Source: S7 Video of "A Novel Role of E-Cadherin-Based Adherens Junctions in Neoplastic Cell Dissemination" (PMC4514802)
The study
The authors seed transformed rat epithelial cells sparsely onto a confluent monolayer of non-transformed IAR-2 rat epithelial cells in glass-bottom dishes. They film how the two cell types interact and test the part played by E-cadherin adhesion.

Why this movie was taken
It lets the monolayer's own E-cadherin be followed while a transformed cell is on it. IAR-2 cells stably express GFP-E-cadherin (green, reports E-cadherin in the normal cells). The IAR-6-1 cell, from a line transformed with dimethylnitrosamine, stably expresses mKate2 (red, marks the transformed cell). Single panel, live confocal imaging, green and red merged. Each frame is the bottom slice of a Z-stack, at the level of the glass; this plane is below the adhesion belts of the IAR-2 cells and mostly shows their lamellae. The printed clock runs from 0 to 329 min, about 7 min per frame over 48 frames. No scale bar is visible in the frames shown.

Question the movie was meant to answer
At the substrate level, where does red signal appear over time relative to the borders between IAR-2 cells, and does the green E-cadherin signal there change or stay the same?

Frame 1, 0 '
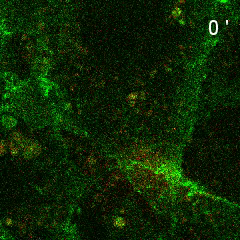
The IAR-2 monolayer is a sheet of epithelial cells bound to their neighbours by E-cadherin, whose extracellular domains pair across the border while catenins couple the tails to actin. In IAR-2 cells the main adhesion belts lie above this plane. Here at the glass, neighbouring cells spread thin lamellae that meet or overlap, so GFP-E-cadherin reports basal membrane and the lowest contacts, not the full belt. The experiment asks whether a transformed IAR-6-1 cell, marked by mKate2, can reach the substrate between these cells, and whether E-cadherin along its route is lost, displaced or kept.

At the start, the IAR-2 cells still appear to be in contact. GFP-E-cadherin is concentrated where several borders seem to converge; one sharp border runs out from there, and broader, weaker bands mark other contacts, probably sloping or overlapping lamellae. Only a faint, diffuse mKate2 haze surrounds the convergence point, with no defined edge or protrusion. The IAR-6-1 cell is therefore probably still mostly above this plane, its haze being out-of-focus light or a first shallow extension downward; one slice cannot separate these. Scattered granules giving signal in both channels are more likely autofluorescent vesicles, such as lysosomes, than pieces of the transformed cell.

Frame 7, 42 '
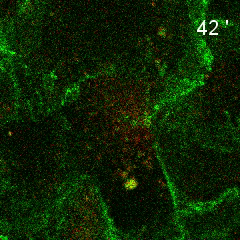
The IAR-2 cells are remodelling their contacts at the glass rather than simply parting. Over the first 21 min the bright meeting point opens into a wedge rich in GFP-E-cadherin, probably overlapping or sloping lamellae. By 35 min its two edges have closed into one narrow border running between an upper and a lower junction. The lamella on the far side from the mKate2 signal probably advanced while overlap was lost, so E-cadherin was gathered into a line rather than removed.

The mKate2 signal, at first mixed with the wedge, lies mostly along its flank from 14 min, then becomes a broader, dim patch beside the upper junction. It still has no sharp protrusion, so the IAR-6-1 cell may be pressing down from above without having reached the glass. At 42 min E-cadherin is faint where the narrow border meets the upper junction, next to this patch. That could be the start of a local opening, or only membrane tilting out of the plane.

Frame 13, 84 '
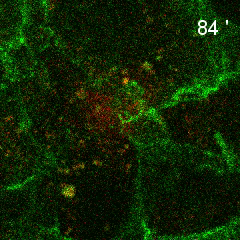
The IAR-6-1 cell's underside comes nearer the glass beside the upper junction and then draws back, while the IAR-2 cells keep reshaping their contacts beneath it. By 49 to 56 min mKate2 condenses into a compact patch whose edge stops at the E-cadherin border; from 63 min it spreads and slowly dims. Even at its brightest the patch has little more than a third of the signal the cell later gives when spread at the glass, and GFP-E-cadherin is not reduced beneath it. The cell has therefore probably not touched the substrate. A rounded body sinking into the sheet explains this as well as a blunt protrusion does, and a small focus change could add to it.

The faint spot at 42 min did not grow into an opening: E-cadherin persists at the junction, and the narrow border below remains traceable, though weaker by 84 min. The bent border above it straightens into an oblique band, split into two strands at 84 min, probably the two edges of overlapping lamellae under changing tension. From 77 min, curved E-cadherin strands extend from the junction into the mKate2 area. These may be IAR-2 membrane folding beneath the cell or new contacts with it; the IAR-6-1 cell's own cadherin is unlabelled, so this movie cannot tell.

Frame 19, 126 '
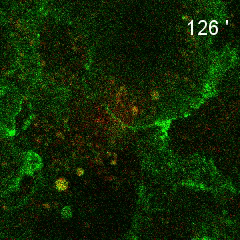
The IAR-6-1 cell still has no footing at the glass, but it now sits over a second IAR-2 border that comes into view. From 91 to 105 min GFP-E-cadherin marks a line running from the upper junction between the upper cell and its neighbour, and the mKate2 haze lies beside this line on the neighbour's side. The haze is compact at 91 min, dims, forms a smaller focus at 105 min, then spreads weakly again. It remains soft-edged, and GFP-E-cadherin is not consistently reduced under it, which fits the cell's underside rising and sinking above the sheet.

E-cadherin is rearranged rather than lost nearby. The two strands of the oblique border broaden into a sheet by 98 to 105 min, then the part nearest the junction narrows into a line by 112 min, probably as lamellar overlap shrinks. The curved strands seen earlier do not persist. The second border fades at 112 min and is faint at 119 min; at 126 min a thin E-cadherin line leaves the junction in much the same direction, with weak mKate2 on both sides. It is thus probably the same IAR-2 border, now beneath the transformed cell, though a new contact with that cell is possible. The lower border becomes diffuse, but may only be tilted. Hollow E-cadherin loops in a neighbouring cell may be membrane folds or large endocytic vesicles.

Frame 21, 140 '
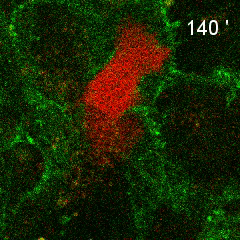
The IAR-6-1 cell now reaches the glass and spreads there, entering along an IAR-2 border. At 133 min a bright, sharp-edged mKate2 patch appears against the thin E-cadherin line. The bright part lies on the upper cell's side, the dimmer part on the other, and the straight edge between them follows the line, which survives as short pieces at both ends of the patch. The cell has probably slipped under a local gap in this border and planted its first foothold beneath the upper cell; the dimmer region is probably cell body still above the plane. By 140 min the foothold is a broad, elongated process, more than twice as large, that has advanced mostly in one direction, its tip close to the next IAR-2 junction. Such rapid growth suggests actin-driven spreading with new integrin adhesions, neither labelled here.

GFP-E-cadherin is now lower within the bright process than around it, as it was not beneath the earlier haze, and it persists along parts of the flanks, so IAR-2 lamellae have probably been lifted or pushed aside. The nearby oblique border survives as a fainter, interrupted strand. Its gap could mean local disassembly or membrane tilting out of plane; E-cadherin is not lost throughout the surrounding contacts.

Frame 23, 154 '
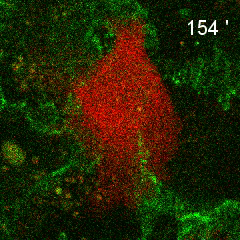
The IAR-6-1 cell turns its first foothold into a broad spread area on the glass, now widening across what was IAR-2 territory. By 147 min mKate2 reaches sideways over the place of the oblique border, with a dimmer lobe beyond it; by 154 min the lobes have merged into a large, tapering patch that also extends back along the lower border. The dimmer lobe is probably thinner, or only partly in this plane.

E-cadherin responds differently from place to place. The interrupted oblique strand is no longer traceable, so that contact has disassembled or been lifted out of the plane. The lower border persists: at 147 min its end sits in a notch between two mKate2 lobes, and at 154 min it runs as a line into the patch with red on both sides. The cell is thus probably passing beneath or around a surviving IAR-2 contact. Toward the far junction, the E-cadherin strand touching the cell's edge at 147 min gives way to scattered clusters, perhaps retracting or ruffling IAR-2 lamellae.

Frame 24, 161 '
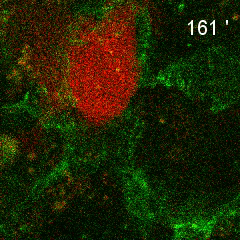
The IAR-6-1 cell abruptly gives up much of its new footing and gathers into a compact, round-fronted area on the side toward which its first process grew. Within 7 min the lobes flanking the lower border have gone, with only weak red flecks left there, while diffuse mKate2 becomes stronger beyond the opposite flank. The cell has probably pulled in a poorly attached margin by actomyosin contraction and shifted its body, although lifting of the lobes out of the plane could contribute. The broad spreading at 154 min was therefore not yet a stable foothold.

The retreat exposes what happened to the IAR-2 contact: GFP-E-cadherin still forms a faint, broken strand from the lower border up toward the red edge. This supports a contact that was thinned or displaced, not eliminated. On the far flank, E-cadherin now forms a band beside the transformed cell, joined to the former clusters. IAR-2 lamellae have probably moved up against it; whether they adhere to it cannot be told.

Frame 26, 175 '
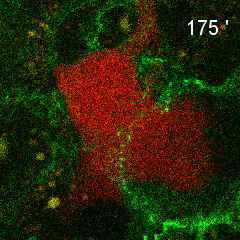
The IAR-6-1 cell now shifts its footing back toward the lower junction and spreads beneath the IAR-2 cells on both sides of their shared border. At 168 min it is a taut wedge with a concave rear edge. By 175 min that edge has moved forward, leaving a narrow mKate2 tail, while two broad, dimmer lobes have appeared ahead of the bright body. Their even, weaker signal suggests thin lamellae only partly filling the slice, driven by actin assembly, while contraction probably pulls the rear in.

At 168 min the faint strand seen at 161 min had become a continuous E-cadherin band along the cell's flank, supporting displacement or tilting over permanent loss. At 175 min the border persists as a beaded line between the lobes. The cell has thus probably passed under a thinned but surviving contact. E-cadherin stays strong at the lower junction, and IAR-2 membrane loops occupy the vacated rear area.

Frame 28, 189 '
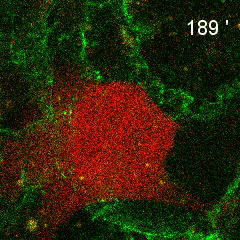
The IAR-6-1 cell crawls at the substrate by trial, extending on one side and then the other. By 182 min the lobe ahead of its body has become brighter and two-armed, reaching toward neighbouring IAR-2 borders around a rounded area without mKate2, probably an IAR-2 patch that stays on the glass. Within 7 min both arms have mostly withdrawn, leaving a concave edge and a tapering remnant, so their hold was brief, while broad, dim lobes spread on the opposite side. Contraction of one front probably accompanies new actin-driven protrusion at the other. In culture without a monolayer beneath, IAR-6-1 cells likewise keep extending lamellipodia after contact, whereas IAR-2 cells stop (PMC2779654). The rear tail thins, then disappears.

The beaded E-cadherin line no longer crosses the cell body by 182 min, surviving only near its lower end; it was either disassembled or lifted above the slice. Behind the cell, E-cadherin strands occupy the tail's former path, consistent with IAR-2 lamellae closing in. The border that met the cell's flank at 182 min is now a faint band with puncta inside the new lobes, so the cell is probably spreading beneath another contact that is thinned, not erased.

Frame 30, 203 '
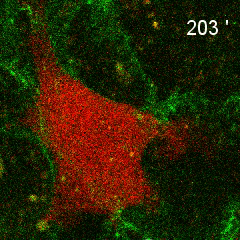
The IAR-6-1 cell turns a broad, exploratory front into a polarized shape, extending along IAR-2 contacts rather than over everything around it. At 196 min its dim lobes swing toward the far-side contacts and fan out beneath them, crossed by beaded GFP-E-cadherin strands, while the remnant of the old arm near the lower junction largely withdraws. By 203 min most of the fan has gone, leaving one long, tapering process with E-cadherin on both flanks. Actomyosin tension between the remaining attachments probably draws the cell's edges into their taut, concave curves.

E-cadherin is again thinned, then regained: the beaded strand within the fan becomes a more continuous line along the cell's flank as the lobes retreat, so the IAR-2 contact was probably lifted or stretched, not dismantled. On the opposite side, a new dim lobe spreads where an E-cadherin border met the cell's apex at 196 min. That strand is no longer distinct there, but E-cadherin stays strong beside the lobe, suggesting another local undercutting.

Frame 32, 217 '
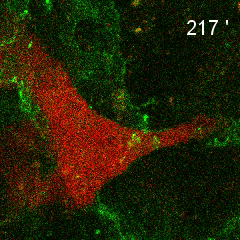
The IAR-6-1 cell drives a second process along an IAR-2 border, so the single-axis shape at 203 min was transient. By 210 min the dim lobe opposite the first process has become a long arm reaching past the field of view, occupying the place of the E-cadherin band that ran out from the junction. By 217 min this arm is thinner and its tip has drawn back to a looped E-cadherin contact. The first process fades at 210 min, then returns broader, crossed by E-cadherin strands. The smooth concave edges suggest actomyosin tension between anchored ends.

E-cadherin is again redistributed rather than simply lost: puncta line the new arm, and by 217 min clusters lie across its neck. These are probably remnants of IAR-2 contact above it, though internalized E-cadherin is possible. On the opposite flank, a diffuse mKate2 lobe spreads beyond a band that stays strong in its upper part but is faint beside the body, suggesting further undercutting.

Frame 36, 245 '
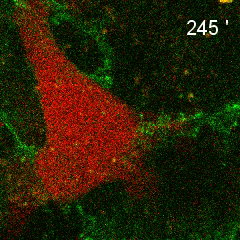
The IAR-6-1 cell withdraws its second arm, and an E-cadherin border returns where it had been. By 224 min GFP-E-cadherin forms a nearly continuous line along the arm's former path, starting at a bright focus on the cell's apex. It is still traceable at 245 min, broader and with weak mKate2 alongside. The return within 7 min does not show how it happened: a lifted contact may have dropped back, or IAR-2 lamellae may have closed in and rebuilt it. In MDCK junctions E-cadherin stays only about 4 min on average (PMC4457789), so either is fast enough. The clusters across the arm's neck at 217 min may be remnants of the old contact that helped restore the line.

The cell draws into a compact wedge by 231 min, its first process dimming, then regrows that process as a bright, thick extension by 245 min. Meanwhile dim lobes appear and mostly retract, one beyond the restored border at 231 min, another curving around an IAR-2 patch at 238 min. On the opposite flank, the previously undercut lobe shrinks, and by 245 min a thin E-cadherin border ends at a notch in the cell, with weak mKate2 spreading below it.

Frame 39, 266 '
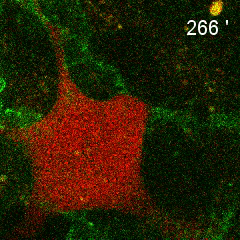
The IAR-6-1 cell stays in place among several IAR-2 cells as a many-cornered body, with E-cadherin borders meeting several of its corners. At 252 min it re-invades the restored border with a broad arm, leaving GFP-E-cadherin mainly on the arm's outer flank plus a few puncta within it. By 259 min the arm has largely gone and a continuous E-cadherin band again starts at the cell's apex. The strand kept on the flank shows that part of the contact was pushed aside and survived; the part inside the arm may have been lifted or taken apart and rebuilt.

The first process meanwhile tapers from a thick extension to a thin tail as the body shifts slightly away from it, probably through actomyosin contraction against a remaining attachment. E-cadherin-rich IAR-2 membrane fills the space beside the tail, suggesting closure behind it. On the opposite side, a narrow process appears between two IAR-2 areas at 252 min, widens, and by 266 min fades into a dim lobe reaching toward another E-cadherin strand. The body's concave sides suggest tension between anchored corners.

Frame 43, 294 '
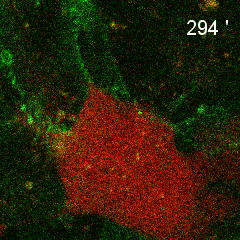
The IAR-6-1 cell moves its body rather than only swapping processes, drawing in its rear as it spreads away from the old tail. The tail shortens to a blunt, forked end by 280 min, briefly tapers again, and by 294 min is reduced to a pointed corner. A side process near the lower edge thins and is gone by then too. On the opposite side, a dim lobe widens at 287 min and the bright body follows into it, with new dim lobes ahead curving around an IAR-2 patch. This fits actin-driven spreading in front and actomyosin contraction behind.

The IAR-2 cells probably close in behind: GFP-E-cadherin forms a line from the trailing corner along much of the tail's former path, without visible mKate2. At 294 min a granule in the cell beside the retreating rear also begins to move the same way, after staying still since 273 min. At the leading side, the E-cadherin band breaks into clusters at 280 min, then appears as short strands meeting the advancing cell's corner, so it is remodelled or displaced but not lost. Mixed signal at the rear flank may be overlap of the two cells or a large vesicle; adhesion between them cannot be judged.

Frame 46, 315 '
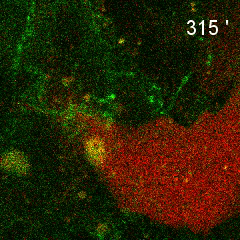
The IAR-6-1 cell keeps to the side it had begun spreading toward, and its rear follows. At 301 min its trailing corner is drawn into a thin spike on the E-cadherin line. The spike is gone by 308 min, and by 315 min the rear is a dim taper while a broad front climbs past the next IAR-2 contact and out of view. The lower margin draws in too, suggesting contraction coupled to protrusion.

The IAR-2 cell behind moves with it, and faster: from 294 to 315 min a granule in that cell shifts by about a fifth of the field's width, nearly twice as far as the retreating edge, while one in the opposite cell shifts by about a third as much. The cell behind therefore spreads into vacated substrate, or is dragged, or even pushes. In the last 7 min the opposite cell's granule also shifts clearly, so by then the sheet as a whole is moving. E-cadherin remodels locally: the line at the old corner breaks into short strands and puncta, while another strand runs to the cell's edge near a notch at 315 min.

The mixed signal at the rear flank condenses into a round body. A similar one appears within the IAR-2 area, so a large vesicle or autofluorescent body is likelier than adhesion.

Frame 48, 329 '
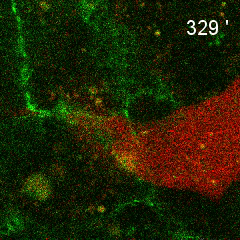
The IAR-2 sheet tightens a contact behind the IAR-6-1 cell, but the cell's rear gains little ground on its neighbours. Granules on both sides, the round body on the cell's rear flank and the rear edge itself all shift in the same general direction by similar distances, roughly a tenth of the field's width in 14 min. The cell and sheet are therefore moving together, or the whole field is drifting. By 322 min the cell sends a broad arm from its lower margin. By 329 min this has withdrawn to a pointed corner and the upper margin has smoothed, so the arm was another probe, probably retracted by contraction. The rear remains a dim, thinning taper; the front is out of view.

GFP-E-cadherin behind the taper sharpens from a broken, diffuse band into a nearly continuous border that bends into the junction at its tip, probably by lamellar realignment and contact zippering. Other strands end at the cell's margins or arch around IAR-2 areas it does not occupy. The rear-flank body loses its round outline, so overlap there cannot be excluded.

Across the movie, the transformed cell spreads beneath IAR-2 borders while E-cadherin is locally displaced, lifted or thinned, often returning after the cell withdraws.

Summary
IAR-2 cells form a sheet held by E-cadherin adhesion. At the glass, their thin lamellae carry GFP-E-cadherin in narrow borders and broader overlaps. For about two hours the mKate2-marked IAR-6-1 cell gave only dim, soft, fluctuating signal beside a junction, with GFP-E-cadherin mostly undiminished beneath it; the cell was probably still above the IAR-2 lamellae, its underside rising and sinking. At 133–140 min it gained a bright, sharp-edged foothold along a thin E-cadherin border, then spread broadly by 154 min and partly retracted by 161 min. From 168 to 266 min it extended and withdrew lobes and arms, some along IAR-2 borders, and its concave edges suggest actomyosin tension between attachments. From about 287 min it moved its body to one side with an IAR-2 cell following close behind, and from 308–315 min its rear and the surrounding sheet shifted together (drift not excluded). An IAR-2 border sharpened behind it by 329 min. Actin-driven spreading at the front and contraction at the rear probably power this, but neither was labelled.

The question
Partly answered. mKate2 begins as haze near converging borders (0 min), becomes a clear foothold along a thin border, mostly beneath one of the two cells (133–140 min), then extends along and across several borders (147–259 min). GFP-E-cadherin does not stay the same: it is low inside bright processes, beaded or interrupted where mKate2 crosses borders (175, 189 min), and often retained on the flanks. It returns after withdrawal (161–168, 224–245, 259 min) and sharpens behind the cell (329 min). The change is therefore local and often reversible. One bottom slice cannot distinguish disassembly and rebuilding from lifting or tilting, nor show the belts above.

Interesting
1. *A long wait before entry.* Dim signal came and went for about 130 min before rapid spreading. In the authors' S5 video a rounded IAR-6-1 cell likewise brightens and dims at this level for about 160 min before sending out a pseudopod, and in the side view of S6 a round cell sits sunk in the sheet before spreading at the glass. The pattern is fairly clear; whether the cell probes or merely settles, and what triggers entry, is a guess. Test: full Z-stacks with labelled paxillin and actin, timing entry against junction tension.

2. *Fast border return.* One border reappeared within 7 min (224 min) and again at 259 min after re-invasion. Contact is readily restored, but speed does not show how: E-cadherin stays about 4 min on average in MDCK junctions (PMC4457789), so rebuilding is fast enough. Part of the contact survived on the arm's flank at 252 min. Test: faster Z-stacks, plus photoconvertible E-cadherin to separate returning from newly delivered protein.

3. *Borders meeting cell corners.* E-cadherin strands end at corners or notches of the IAR-6-1 cell (245, 266 min). These could be heterotypic adhesions that anchor its edges, or simply invasion along borders. IAR-6-1 cells form E-cadherin adhesions with IAR-2 cells above the sheet (S4 video), and an IAR-6-1DNE cell, from a line that does not form cell-cell contacts (S9), stays round and does not invade (S10). That makes adhesion plausible here, but confidence at these corners is low. Test: label IAR-6-1 cadherin in a second colour, cut strands by laser and watch corner recoil, and repeat with IAR-6-1 E-cadherin depleted.

